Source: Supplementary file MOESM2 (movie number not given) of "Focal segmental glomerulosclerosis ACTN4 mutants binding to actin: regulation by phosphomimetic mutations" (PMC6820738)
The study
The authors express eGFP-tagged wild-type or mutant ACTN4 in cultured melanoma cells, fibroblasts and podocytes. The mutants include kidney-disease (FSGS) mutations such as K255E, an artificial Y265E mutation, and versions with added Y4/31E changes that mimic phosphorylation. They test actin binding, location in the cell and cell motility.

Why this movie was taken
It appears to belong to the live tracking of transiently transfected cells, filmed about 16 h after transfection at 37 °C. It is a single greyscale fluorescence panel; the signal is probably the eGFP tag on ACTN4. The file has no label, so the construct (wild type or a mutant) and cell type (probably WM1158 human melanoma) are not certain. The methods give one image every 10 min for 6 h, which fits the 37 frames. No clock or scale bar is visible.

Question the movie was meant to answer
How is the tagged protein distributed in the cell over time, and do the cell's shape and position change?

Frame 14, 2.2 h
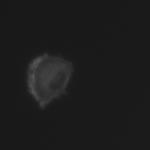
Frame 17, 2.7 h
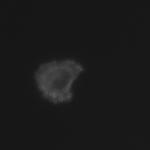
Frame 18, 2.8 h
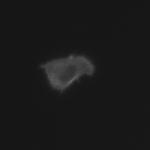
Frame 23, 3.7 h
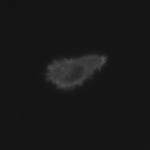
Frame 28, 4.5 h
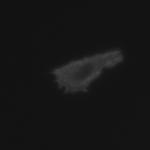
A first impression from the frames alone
A side protrusion repeatedly regrows onto the same patch of substrate. Seen: a ragged lobe covers this spot at 2.7 h and collapses at 2.8 h. A pointed corner returns there at 3.0-3.2 h, the edge withdraws at 3.3-3.7 h, and a new lobe reaches nearly the same spot at 3.8-4.2 h before collapsing at 4.3 h. The match holds in the fixed field of view while the rest of the cell moves and reshapes. Inference: the cell may be following a local memory such as leftover adhesion proteins, retraction fibres, deposited matrix or a sticky spot. An internal oscillator at that corner could give the same pattern. Chance is a real alternative, because the cell offers only a few corners and moves slowly.

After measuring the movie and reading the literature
Corner returns to one patch, as chance predicts
One corner of one crawling melanoma cell pulls back and pushes out to nearly the same spot three times, but the whole cell bobs with it, and 26% of randomised versions of the cell show at least as much revisited ground, so no memory of the spot is needed.

Tests that could not be run come first: the crop has no landmark, so drift cannot be measured; there is no adhesion or matrix label and no second wild-type cell. The test that could be run went against the claim.

A single melanoma cell, very probably the paper's wild-type ACTN4-eGFP example, crawls for six hours. One lower corner is said to withdraw and regrow onto the same patch, as if remembering it.

The sequence is visible. The lower edge reaches y=104 at frame 17, 93 at 18, 102 at 19, 86-91 at 21-23, 100-103 at 24-26 and 91 at 27: three entries in the window and one earlier, at frame 15. But the lobe does not act alone. Nucleus and opposite edge move with it (step correlations 0.85 and 0.70). Removing the fast common movement abolishes the first 'collapse' (98 instead of 93) and leaves one retraction, one regrowth and a final withdrawal; visits fall from three to two, or three by one of the corrections. That movement may be the body itself or stage error between 6-10 positions.

Is the place match more than chance? In the claimed window, the area visited three or more times is 86 pixels, against 57 in surrogates with rotated, time-shifted edge fluctuations. Of 200 surrogates, 26% do as well and 97% contain such pixels; the best window anywhere gives p=0.35. The patch is one of four such clusters in that window. Exact tip coincidences show no excess, although that test missed the claimed return and is weak. No GFP residue is seen on the vacated patch, though compression would hide a faint one. None of four other movies has a comparable patch, but they carry other constructs and mostly slower cells.

Evidence the other way remains. Over six protruded frames, chosen afterwards, the tip's x position varies by 1.9 pixels in the field but 4.1 relative to the nucleus, as though the corner stayed while the body advanced. Film-wide, strict three-visit areas are mildly raised (p=0.08-0.10).

The best reading is ordinary protrusion and retraction in a cell with few corners and slow drift. Such behaviour is known: randomly arising transient lamellipodia and random or oscillating melanoma lamellipodia. Attraction to visited ground is known for whole MDCK cells, with proper controls. The source paper reports speed and protein distribution only. What is seen is one cell and one clear local cycle; any cause is untested. Fiducial beads with paxillin imaging would decide.

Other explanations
1. Substrate memory (deposited matrix, retraction fibre, sticky spot): about 8%. For: tip x SD 1.9 vs 4.1 px; p=0.08-0.10 film-wide; patch lay under the cell in f1-11. Against: window test p=0.26, 3 other patches equally revisited in the same window, visits fall on common-motion removal, no visible residue; earlier coverage was broad, so does not pick this spot. Needed but impossible here: adhesion or matrix label.
2. Mainly stage repositioning error: about 9%. For: 6-10 positions imaged each round; centroid steps anti-persistent (lag-1 -0.15 y, -0.30 x; -0.24, -0.31 without frame 1); opposite edges move together. Against: f21-23 retraction and f24-26 regrowth survive removal of fast common motion. Needed but impossible: landmark.
3. Internal oscillator at that corner: about 5%. For: lobe length from nucleus rises and falls. Against: one surviving cycle, uneven spacing (f17, 19, 24-26), corner slides about 10 px relative to the nucleus. Too few cycles to test.

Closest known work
Nearest opened: PMC3914813 (passages), randomly nucleated transient lamellipodia that repeatedly appear and retract, including mention of melanoma cells. Same: repeated protrusion without memory. Differs: a model, shorter time scales, no test of place.
PMC5436877 (opened, passages): melanoma lines 1205Lu and SBcl2 with persistent, random or oscillatory lamellipodia. Same: melanoma cells extending and retracting continually. Differs: no return to one spot.
PMC8257581 (opened, passages): MDCK cells leave fibronectin/laminin footprints that attract them back. Same: return to visited ground. Differs: whole-cell paths on micropatterns over 48-96 h, with conditioned-substrate controls.
Not opened (abstracts): PMC4167701 (filopodia adhesions mature with local lamellipodial cycles); PMC10431708 (fibroblast tracks guide cancer cells).
Left as new: nothing shown; only the untested idea of memory at the scale of a cell corner.

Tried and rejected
Whole-movie occupancy runs: fewer 3-run pixels than surrogates (2133 vs 2427, p=0.99), but this mixes early spreading with later shapes. Tip-coincidence test: radial rendering loses real tips (32 to 14 pairs) and the claimed f19-f24 pair is not among those listed; superseded by edge-visit tests. Two-visit pixels: fewer than surrogates in main (p about 1), more in MOESM6 at 6 px (43 vs 32, 0 of 15 surrogates reach it) but not at 4 px (p=0.27). First nucleus tracker noisy; replaced. Neighbour-based jitter check: no steady neighbour in any movie. Common-motion removal may also remove real cell movement. S2A scale bar has no stated length, so distances stay in pixels.

